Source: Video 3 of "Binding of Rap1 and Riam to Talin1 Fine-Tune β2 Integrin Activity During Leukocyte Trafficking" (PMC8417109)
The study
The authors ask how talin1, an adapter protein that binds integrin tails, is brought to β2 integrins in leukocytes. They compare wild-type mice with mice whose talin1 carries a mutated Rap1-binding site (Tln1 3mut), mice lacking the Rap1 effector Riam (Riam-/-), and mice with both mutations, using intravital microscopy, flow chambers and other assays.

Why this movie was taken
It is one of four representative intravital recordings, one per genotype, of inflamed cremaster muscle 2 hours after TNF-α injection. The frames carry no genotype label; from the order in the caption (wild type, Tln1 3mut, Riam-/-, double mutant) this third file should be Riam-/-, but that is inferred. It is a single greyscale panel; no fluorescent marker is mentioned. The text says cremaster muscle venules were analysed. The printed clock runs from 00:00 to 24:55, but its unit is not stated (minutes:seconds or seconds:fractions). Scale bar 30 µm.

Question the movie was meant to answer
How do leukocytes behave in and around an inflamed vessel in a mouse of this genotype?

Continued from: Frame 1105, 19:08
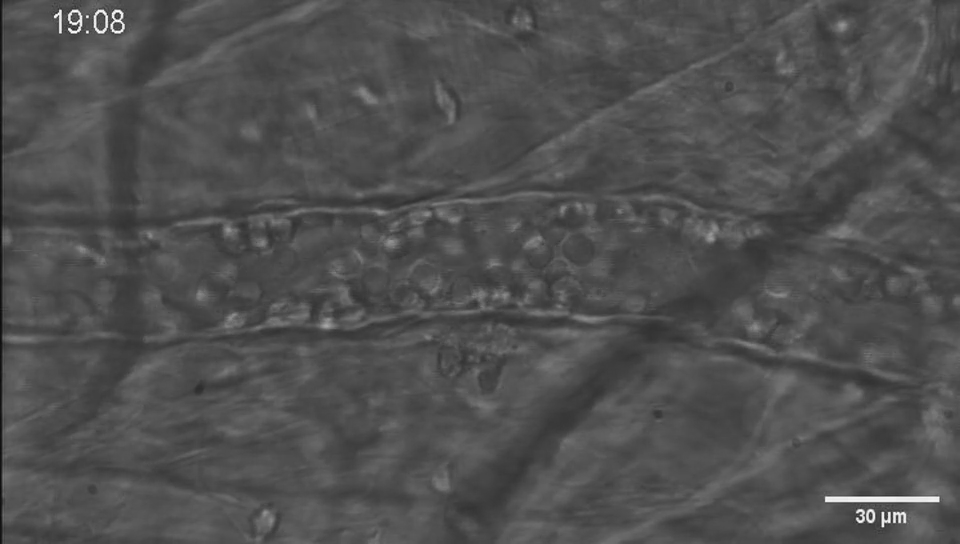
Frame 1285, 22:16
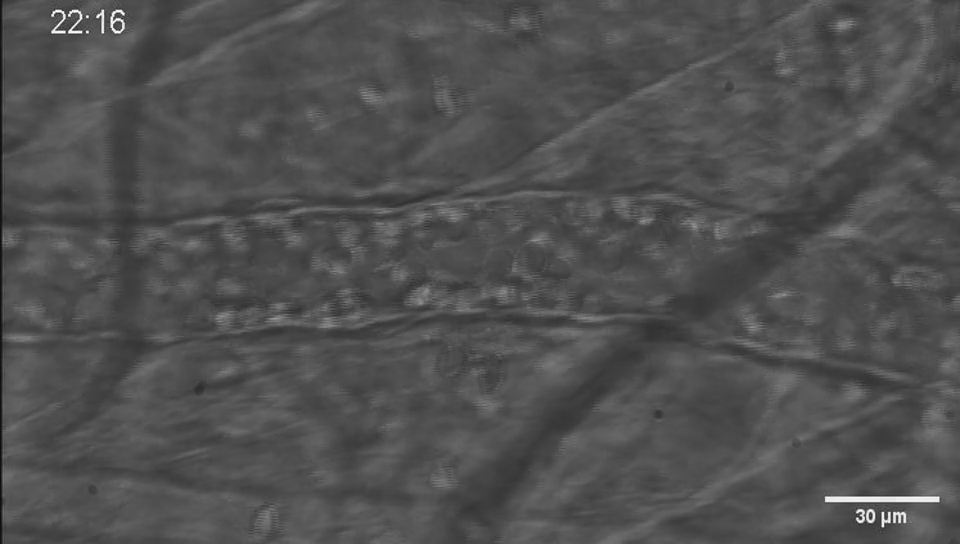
Leukocytes keep entering from upstream and slow-rolling the length of the venule. Before and beneath the narrower crossing vessel, one travels 18 µm by 22:14 at nearly 5 µm/s at video rate; between that vessel and the old cluster two others cover 13–15 µm at about 3 µm/s; beyond the broader vessel another covers 15 µm at over 4 µm/s. All move downstream, consistent with flow pushing cells whose selectin and integrin bonds keep breaking and re-forming.

Cells also gather on the wall opposite the granular cell just past the narrower vessel by 20:11, then rearrange, so those contacts are short-lived. At the other extreme, the cell above the granular cell's downstream side is still in place at 21:52, about 52 s after the start: clear firm adhesion among many rolling neighbours.

In other work, Riam-deficient neutrophils adhere and spread less well through αMβ2 (PMC9266208). If this is Riam-/-, adhesion may be reduced but is not abolished. The crowded lumen and faded granular cell at 22:16 reflect blur across the whole tissue, not recruitment or degranulation. No wall crossing is visible.

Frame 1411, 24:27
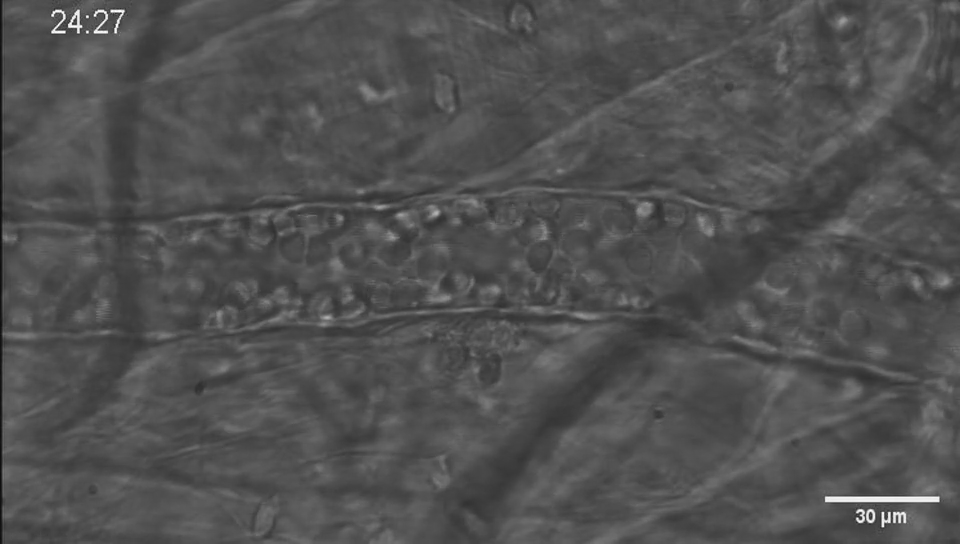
Leukocyte traffic stays brisk, with cells rolling in beneath the narrower crossing vessel along both walls. By the opposite wall, a cell advances about 9 µm from 22:42 to 24:10 and carries on under that vessel rather than vanishing at it, at roughly 2.6 µm/s at video rate. By the granular-cell wall, a bright cell covers about 7 µm from 22:42 to 24:25, near 1.7 µm/s, and neighbours move at similar or faster pace. Just downstream, another rolls 15 µm toward the old cluster at 7.5 µm/s. Beyond the broader vessel a cell covers nearly 17 µm at over 3 µm/s.

This mixture suggests that newly captured cells roll fast and then slow as β2 integrins engage. If this is Riam-/-, that sequence probably persists without Riam, but its efficiency needs a wild-type comparison.

The firmly held cell above the granular cell loses its outline from about 22:55; it may have let go, changed shape or been hidden by neighbours. Sharper focus after 22:16 resolves many rounded cells over the lumen, so their clearer view does not show new recruitment. No wall crossing is visible, so exit remains untested here.

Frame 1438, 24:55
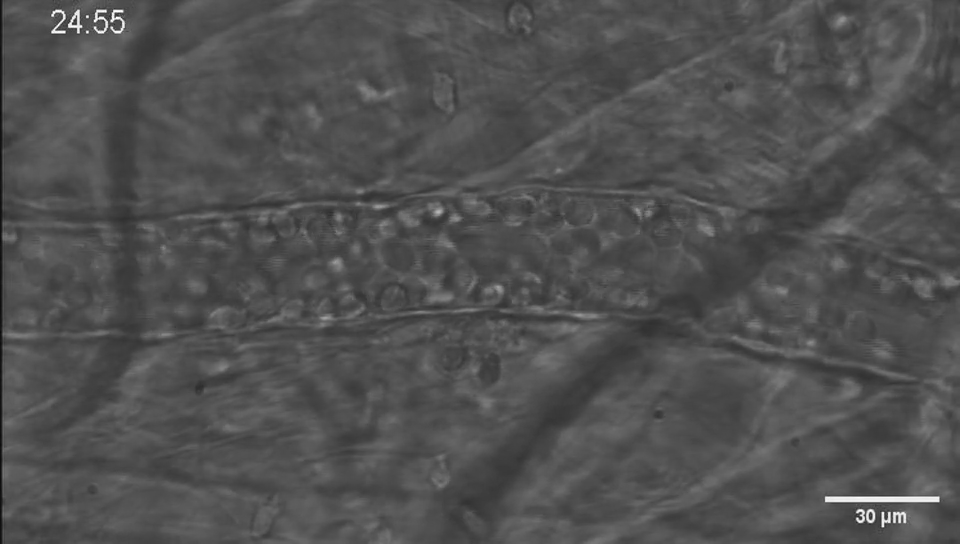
Leukocytes end the recording as they began, most rolling slowly downstream and some held. In these 28 counts, about 1 s at video rate, a cell over the lumen beside the old cluster moves 6 µm, and others above the granular cell's downstream side and near the broader crossing vessel move about 5 µm. On the granular-cell wall, several cells in and just upstream of the cluster shift by 0.4 µm or less while a rounded one behind them edges nearly 2 µm. The held cells are strongly bound for the moment, but one second cannot prove arrest.

A dark cell over the mid-lumen is no longer distinct from 24:43; it may have rolled on, detached or left focus. Crisper outlines near the broader vessel do not by themselves show new arrests.

If this is Riam-/-, β2 integrins were probably active enough for slow rolling and some firm adhesion throughout, perhaps through direct Rap1–talin1 binding; only comparison with the other genotypes can show how much was lost. The whole recording probably lasts about one minute, too short to judge exit, and no wall crossing was seen.

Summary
TNF-α-inflamed endothelium catches passing leukocytes with selectins. In other work, talin1-activated β2 integrins then grip ICAM-1, slowing rolling and allowing arrest. This venule is lined with leukocytes from 00:00. Nearly all of them move one way, from the narrower toward the broader crossing vessel, probably with flow. The clock probably counts video frames at about 25 per second: breathing twitches come every 15 counts, and the file then lasts about one minute, not 25. On that reading most tracked cells move at roughly 0.5–2 µm/s, with some near 10 µm/s, which fits slow rolling rather than arrest or crawling. Cells often slow as they travel and queue behind others, as in the row above the granular cell from about 04:19 and before the broader vessel around 12:30. One cell above the granular cell does not move from 00:00 to 21:52, about 52 s, which is firm adhesion; another in the upstream cluster holds to about 15:40. No wall crossing was seen.

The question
The movie answers partly. Leukocytes in this vessel are captured, roll slowly, and a few adhere firmly. Arrivals are clear at 04:19, 10:46 and from about 14:00. If the animal is Riam-/-, Riam is not strictly required for slow rolling or adhesion; direct Rap1–talin1 binding could support both, which this movie cannot test. A review reports faster rolling and less adhesion when the talin1 mutation and Riam loss are combined than in wild type or either single mutant (PMC9266208). Tracked the same way, the fastest tenth of moving cells exceed about 3.2 µm/s here and 6.4 µm/s in the fourth file, the double mutant by caption order. That agrees in direction, but it is one vessel each, unknown flow and unlabelled cells; the wild-type file shakes too much for a fair comparison. About a minute is also too short to judge exit.

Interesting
First, timing changes the biology. Taken as seconds, the same movement would be about 1–2 µm per minute, slower than crawling in other work (about 10 µm per minute, PMC4007766). Confidence in the frame-count reading is high; the original frame rate would settle it.

Second, rolling cells slow where others are held. Integrins may engage progressively, or cells may simply crowd behind an adherent neighbour. Confidence is moderate for the slowing, low for the cause; an antibody to extended β2 integrin, or blocking LFA-1 and Mac-1, would test it.

Third, an elongated cell in the tissue beyond the wall opposite the granular cell changes shape and shifts about 7–8 µm by 24:55, roughly 7–8 µm per minute on the frame-count reading. It may be an emigrated neutrophil, so exit may have happened before filming. Cells on the other side also become distinct by 09:43, though focus could explain that. Confidence is moderate for movement, low for identity; Ly6G and macrophage labels would test it. The granular perivascular "cell" may likewise be several: two rounded bodies lie beneath granular material late on. Avidin and CD206 labelling would tell mast cell from macrophage.

